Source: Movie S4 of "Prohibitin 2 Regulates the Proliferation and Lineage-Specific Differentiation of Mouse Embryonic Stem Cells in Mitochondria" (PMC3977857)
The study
PHB2 is a protein found mainly in mitochondria. The authors lower or raise its level in ES cells and examine cell growth, survival, differentiation and mitochondria.

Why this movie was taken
It is one of four time-lapse confocal movies of mitochondria in ES cells. The cells are EBRTcH3 mouse ES cells carrying a PHB2-specific miR (a knockdown construct) under a tetracycline (Tc)-regulated promoter. The miR is expressed only without Tc. According to the caption, these cells were cultured with Tc for 4 days, so the knockdown is off; this is the control for Movie S3 (same cells, no Tc). Single panel. Red shows mitochondria; the dye is not named for the movies (MitoTracker is used elsewhere in the paper, so it is likely but unsure). 60 frames; the printed clock runs from 0 to about 3 min 14 s, so about 3.3 s per frame if evenly spaced. Scale bar 5 µm.

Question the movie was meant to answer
What are the size, shape and movement of mitochondria in these cells when the knockdown is not switched on, for comparison with cells in which it is?

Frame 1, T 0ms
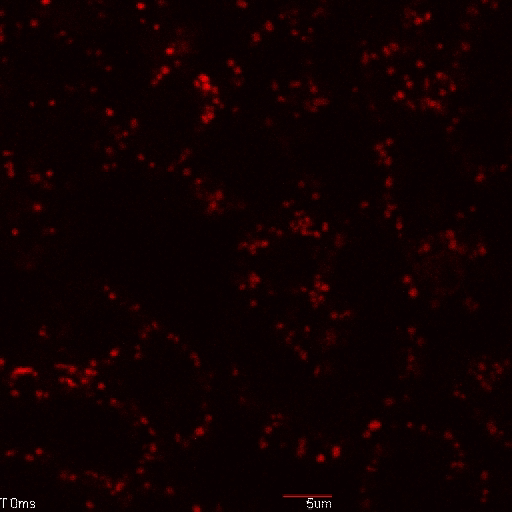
These mouse ES cells are packed together as in a colony, each with a large nucleus and only a thin shell of cytoplasm in which its mitochondria must fit. The mitochondria are the labelled structures, probably stained with MitoTracker; plasma membranes and nuclei are unlabelled. Curved rows of mitochondria skirt dark areas roughly 10 µm across, which are most likely nuclei.

In cells generally, mitochondrial shape reflects a balance of fusion (mitofusins outside, OPA1 on the inner membrane) and Drp1-driven fission, while motors on microtubules move the organelles. PHB2 forms ring complexes with PHB1 in the inner membrane and, in other cell types, its loss destabilises long OPA1 and fragments mitochondria (PMC3493444). Here Tc keeps the PHB2 miR off, so the movie should show the baseline for shape and movement.

At this baseline, most mitochondria are already short: separate grains about 0.5–1 µm across, some clustered beside nuclei, with only a few rods of about 1.5–2 µm scattered among them, the brightest in the far-left cell. Small, globular mitochondria are typical of undifferentiated mouse ES cells in other work (PMC7204333), so this need not mean damage. A thin optical section also cuts longer tubules into dots, so some grains may be connected out of plane. Movement cannot be judged from one frame.

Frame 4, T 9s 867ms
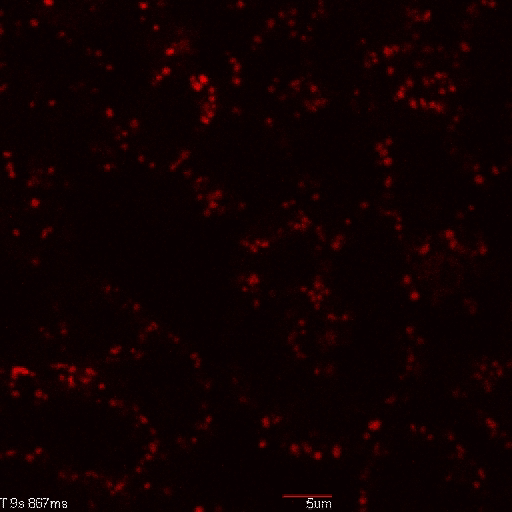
Over these 10 s, most mitochondria stay in place and jostle within about half a micrometre, while a few shift further. The rows around the presumed nuclei keep their layout, as expected if crowding and cytoskeletal tethers confine the organelles in the thin cytoplasm. Neighbours move independently, so this is not stage drift.

One encounter is a good candidate for fusion. In the row left of the central cell, a short rod and a grain lie end to end with a clear gap until about 7 s; by 10 s the gap has filled and they look like one rod about 2.5 µm long. Mitofusins and OPA1 could merge them this way, although close contact, or a hidden link moving into the optical section, would look the same.

Near the lower cells, a two-lobed body does the reverse: its lobes move from about 0.6 to 1.5 µm apart and join their neighbours in a short row. That could be fission, or two overlapping grains drifting apart at roughly 0.1 µm/s, slow enough for brief motor pulls or jostling. The longest rod, in the far-left cell, keeps a bent end. A short rod in the central cell's upper row is lost between the last two frames, probably by leaving the section.

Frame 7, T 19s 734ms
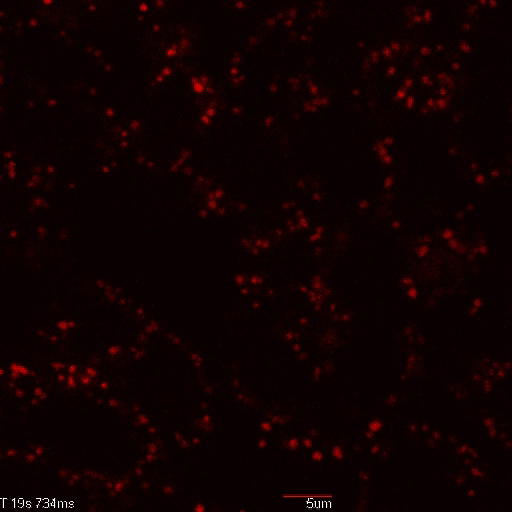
The mitochondria keep their overall layout, but individual ones move into and out of the optical section within seconds, so part of their motion is probably vertical. Beside the central cluster, one of the brighter mitochondria fades to a haze within about 3 s while a close neighbour sharpens. Elsewhere, dim grains brighten as others are lost. These opposite changes argue against bleaching, loss of membrane potential across the cell or a focus shift of the whole field. Motors or cytoplasmic jostling could each move a mitochondrion this far.

Below the central group, two grains already about 1.5 µm apart draw slightly together and then spread to about 1.7 µm. A dark gap separates them throughout, so these are neighbours changing distance, not one mitochondrion dividing. In the upper curved row, two bright grains close up into one blob while the middle of the row fades. That shows contact or overlap, not proven fusion. The rod that had joined a grain end to end, left of the central cell, is still continuous at 20 s, which strengthens that fusion reading a little. The baseline remains short mitochondria with local, undirected movement.

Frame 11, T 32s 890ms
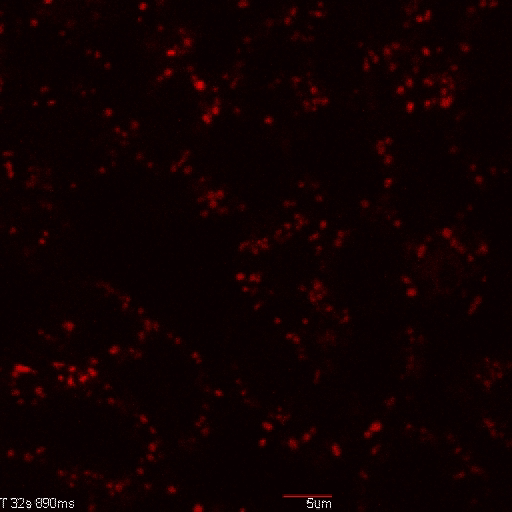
The mitochondria still move by short, independent steps, and another pair gives a candidate for division. In the central cell's upper group, a two-lobed mitochondrion opens into two grains, and their centres move from about 0.7 to 1.6 µm apart over 13 s. Drp1-driven fission would look like this, but no thinning neck is resolved, so two touching mitochondria drifting apart would fit equally well.

Just beside them, a faint haze sharpens into a bright grain within about 10 s, in the same place where a bright mitochondrion faded shortly before. It briefly lies at the end of a short dim row, then appears as a compact two-lobed body. It has probably returned to the optical section, followed by a tail or by neighbours, rather than being newly made or suddenly energised. Near the lower cells, a bright grain vanishes while its neighbours stay.

In the lower-left cell, a pair closes into one spot by 23 s, partly reopens by 26–30 s and rounds up again by 33 s. Two mitochondria overlapping explain this in-and-out movement better than fusion does. The overall population remains short and locally mobile, with no visible shift toward longer tubules.

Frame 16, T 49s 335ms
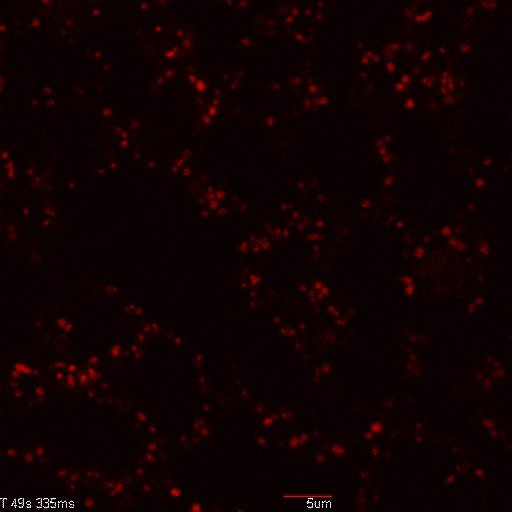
The mitochondria still mostly hold their positions around the nuclei, and pairs join and part in both directions, so short shapes need not mean that fusion has stopped. Near the upper edge of the field, two grains with a clear dip between them become a continuous curved rod about 1.7 µm long by the end of the interval. This is another fusion candidate, but two closely touching mitochondria would look alike at this resolution. In the lower-left cell, the pair that had overlapped into one spot opens again to about 0.9 µm. Two neighbours sliding over each other explain that repeated closing and opening better than fission does.

In the central cell, one bright grain disappears between about 36 and 43 s, while a two-lobed mitochondrion on the other side fades over the last 10 s. Nearby mitochondria stay bright, so both probably left the optical section. Between them, a loose cluster briefly lines up as an arc and then loosens again. Such reversible spacing suggests local jostling or short motor pulls rather than sustained transport.

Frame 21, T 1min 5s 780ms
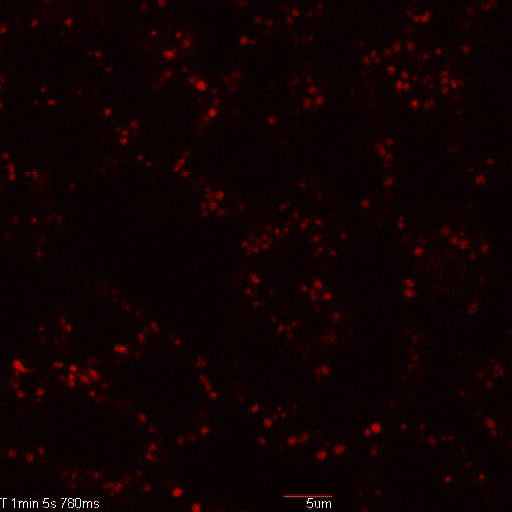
The mitochondria are still short and locally mobile, but one now comes to lie end to end with another, without clearly merging. In the thin cytoplasm between the lower and central cells, a faint mitochondrion moves about 1 µm sideways over roughly 10 s, sharpening as it comes, and reaches the end of a dim, elongated neighbour. By about 62 s they form one bent, beaded line roughly 2.5 µm long, which brightens further by 66 s, probably as it moves into the optical section. Between the two, however, the signal still drops to about half. Contact therefore fits better than a merger by mitofusins and OPA1, although a thin bridge could be too dim to see.

Just below, a compact clump spreads into a short row, while an arc in the upper-right cell loosens into separate grains, so grouping remains reversible. The curved rod near the upper edge still looks nearly continuous 16 s later, with only a shallow dip along it, which modestly favours a single organelle over a passing contact.

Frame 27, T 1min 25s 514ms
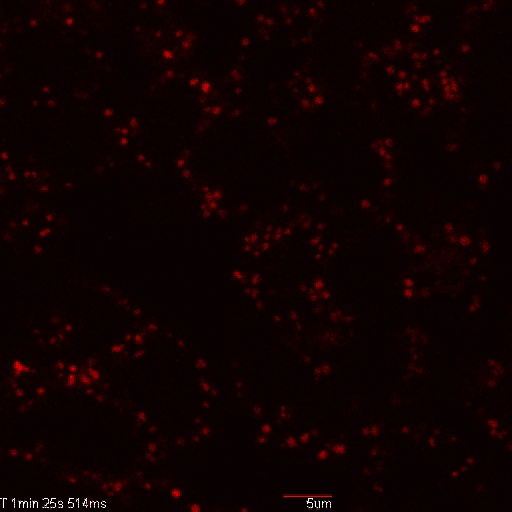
Mitochondria in this baseline can hold a rod shape for about a minute and then lose it within seconds. Left of the central cell, the rod that had formed end to end at about 10 s is still a rod at 82 s, though its upper end has dimmed; by 86 s it is one bright, round grain less than 1 µm across. No fragments appear beside it. A rod tipping end-on would look like this, as would abrupt contraction.

The beaded line in the thin cytoplasm between the lower and central cells comes apart: the end grain stays close until about 72 s but is clearly separate by 76 s, leaving its elongated neighbour behind. The same two partners part, so they were probably only touching, although a brief fusion followed by fission cannot be excluded; such pairs occur in other cells (PMC3359327). Near the upper edge, the curved rod shortens slightly to about 1.5 µm. The bright grain now beside it sharpened from haze, so it need not be a fragment.

At the left margin of the central cell, a mitochondrion sharpens within about 6 s where one had vanished half a minute earlier, most likely the same one returning to the section. To its right, in the right-hand cell, a pair stays about 1 µm apart throughout.

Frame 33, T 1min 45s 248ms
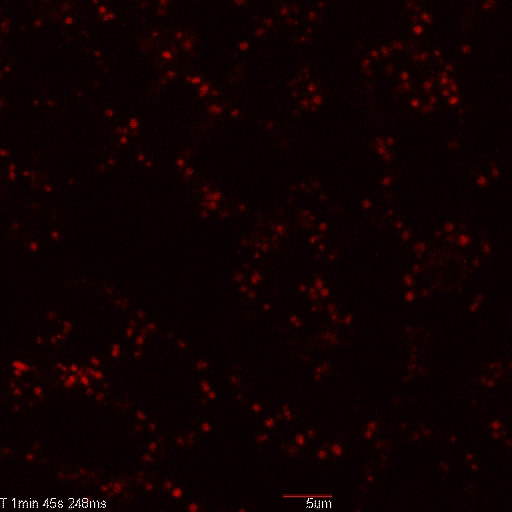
The mitochondria remain short, but a neighbourhood of them now leaves the optical section together, suggesting that the cytoplasm itself shifts locally. Along the upper arc of the central cell, a row of distinct grains blurs from about 95 s, and the left-margin mitochondrion that had sharpened earlier dims by 99 s. The cluster across the same presumed nucleus stays sharp, which argues against cell-wide depolarisation or a focus shift of the whole field.

Neighbours also part and meet. In the right-hand cell, the pair that had stayed about 1 µm apart separates to about 1.6 µm, mostly after 95 s, so they are probably independent organelles. Below the central cluster, two grains just over 1 µm apart close into one compact two-lobed body by about 102 s; this could begin fusion, but contact is enough to explain it. Lower down, another pair swings from side by side to nearly end-on while staying close, as a tethered pair or one short, beaded mitochondrion would.

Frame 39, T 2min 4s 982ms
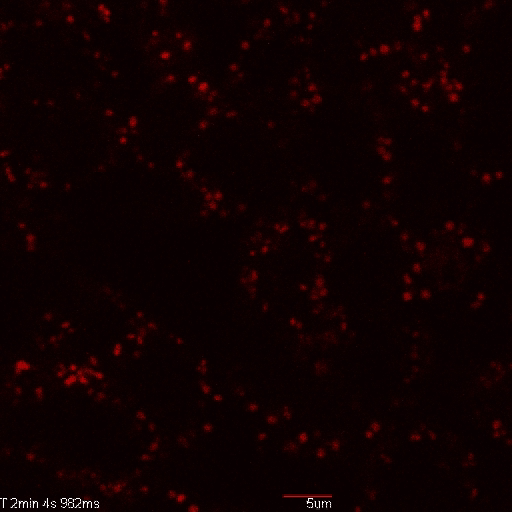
The mitochondria keep exchanging with the planes just above and below, within a layout that stays short and mostly local. At the lower edge of the right-hand cell, a faint mitochondrion sharpens into a bright grain over roughly 10 s. Beside the central cell's lower end, a small group stays distinct until about 118 s, then blurs to haze by 125 s. Part of the upper arc that blurred earlier is sharp again, which supports a reversible vertical shift over a loss of membrane potential.

Spacing also stays reversible. Along the central cell's left margin, several separate grains gather into one compact clump, while the pair that had parted in the right-hand cell remains about 1.7 µm apart. The two-lobed body below the central cluster still has two lobes 20 s on, so my suggestion of beginning fusion gains no support. Local cytoplasmic flow or short motor pulls probably drive these moves, with no resolved fusion or fission.

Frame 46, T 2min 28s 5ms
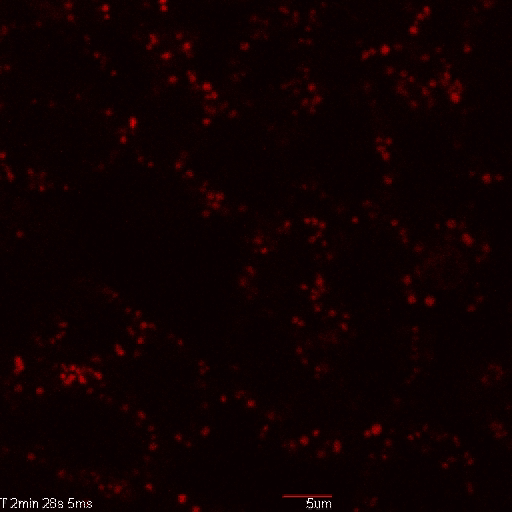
The mitochondria that blurred at the central cell's lower end are coming back as separate grains, so they had most likely left the optical section rather than lost membrane potential. A small arc of three sharpens by about 138 s, and two more grains emerge from the haze below it by 148 s. Meanwhile, one grain in the right-hand cell's left-hand row vanishes between about 132 and 138 s, while the two grains below it stay bright and roughly 1.8 µm apart. Exchange between planes is therefore local and goes both ways.

Grouping is equally reversible: the clump on the central cell's left margin loosens into two main grains. In the cytoplasm below, one member of a touching pair becomes larger and brighter by about 138 s, but its partner is still beside it. It has probably centred in the section or overlapped another mitochondrion, rather than fused with its partner. The control population remains short and locally mobile, with no sustained transport or elongation.

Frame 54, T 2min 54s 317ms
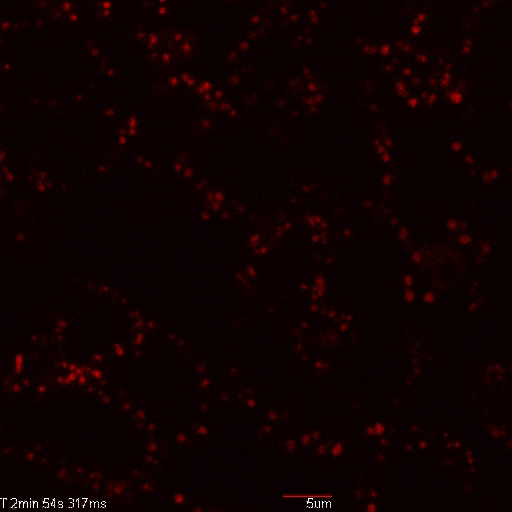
The mitochondria remain short and keep crossing the optical section, but one makes a clearer lateral step than most. Between the central and right-hand cells, a small, isolated grain holds still until about 161 s, then shifts roughly 1.3 µm over the next 10 s while its neighbours barely move. That is about 0.13 µm/s, so a brief motor pull along a microtubule is plausible. It stays sharp for the first 1 µm, so that part is real lateral movement; it dims only at the end, and a grain sharpens close by within 3 s, probably the same one.

Below the upper-right cluster, a mitochondrion emerges from near-darkness at about 158 s and brightens steadily to 174 s without moving sideways. In the right-hand cell, a hazy one sharpens at a similar pace while the pair beneath it stays separate. Such local arrivals fit vertical movement better than a rise in membrane potential.

At the far left, a lobed body now looks like a straight rod about 1.7 µm long. It may be one mitochondrion straightening or two aligned in contact, so it is not evidence of fusion. The touching pair low in the right half also still has two parts.

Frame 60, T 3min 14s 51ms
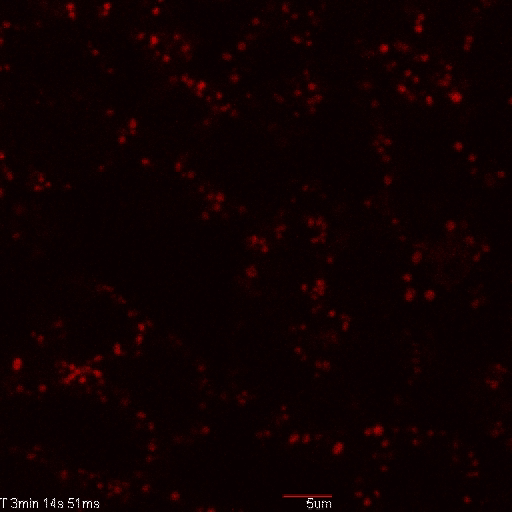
The mitochondria finish the recording much as they began: short, held around the presumed nuclei, and regrouping locally without building a network. At the far left, the rod shortens from about 1.7 µm into a rounded body of about 1.3 µm by the end, mostly after about 180 s. It may have tilted out of plane or contracted, or two aligned grains may now overlap, so its straight form was not lasting elongation.

Contacts again change both ways. At the central cell's left margin, a close pair ends as one spot, while at the cell's lower end one grain with a dim neighbour becomes two about 0.7 µm apart. Overlap and movement between planes explain both as well as fusion or fission. The touching pair low in the right half still has two parts. The label as a whole has dimmed gradually by about a fifth since the start, more like bleaching or slow loss of focus than a cellular event.

With PHB2 knockdown off, short mitochondria making mostly submicrometre moves are therefore the baseline, so grain shape alone cannot indicate PHB2 loss. Rates of fusion and fission remain unmeasured; a photoactivatable matrix marker could test content mixing.

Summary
Mouse ES cells have large nuclei and little cytoplasm, so their mitochondria are confined to narrow rims and small clusters around presumed nuclei. Fusion, Drp1-driven fission and motor transport set mitochondrial shape and place in cells generally; PHB2 supports the inner membrane, and its knockdown is off here. Most mitochondria were grains about 0.5–1 µm across, with a few rods of about 2 µm, and this held from 0 s to 3 min 14 s. About 94% of tracked 10-s moves were within half a micrometre. One of the clearest larger steps was about 1.3 µm after 161 s. Many mitochondria faded or sharpened within seconds while neighbours did not, most likely by crossing the optical section; part of one cell's upper arc blurred from about 95 s and was sharp again by 125 s. Pairs met and parted throughout. The best fusion candidate joined end to end at about 10 s left of the central cell, stayed a rod until 82 s, then became one round grain by 86 s. A beaded line seen at 62–72 s always kept a gap, so it was probably contact. No fusion or fission was proven.

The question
With the knockdown off, mitochondria are small, mostly round or slightly oval, held near the nuclei, and locally mobile without sustained transport or a visible network. The movie answers this partly. Size and shape in the section are clear throughout, although a thin section can make tubules look like grains. Movement is only partly answered, because mitochondria leave the plane and many cannot be tracked. In Movie S3, with the knockdown on, mitochondria are fewer and wider (median about 0.9 against 0.6 µm), some are large round bodies, and diffuse dye fills parts of the cells, while movement over 10 s is similar. Swelling and loss therefore separate the two fields better than motion does. However, each is one field, and Movie S2, another control with its construct off, has denser and longer mitochondria, so many cells must be measured before crediting PHB2.

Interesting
First, some mitochondrial clusters persist while nearby ones regroup. In a group of about five left of the central cell, three core grains keep their arrangement from early in the movie to 3 min 14 s, while outer ones come and go. The persistence is clear; tethering to ER or cytoskeleton is a guess. Co-labelling ER and microtubules, then applying nocodazole, would test it.

Second, the right-hand cell keeps a faint haze several micrometres wide, curved around a dark, rounded centre of about 2 µm and ringed by mitochondria. It may be dye in cytoplasm covering the top of a nucleus, dye inside a nucleus, or mitochondria out of plane. The haze is real but its source is uncertain. A DNA stain, z-stacks and a genetically encoded matrix marker would distinguish these.

Third, the two most obvious rods both end round: the one left of the central cell within about 3 s at 82–86 s, and the one in the far-left cell more slowly, from about 2.0 to 1.3 µm over the movie. Light stress could round mitochondria, but the typical length stays near 0.95 µm throughout, so general rounding is not seen. Tilting or overlap is equally likely, and confidence is low. Fast z-stacks at several laser doses would test this.

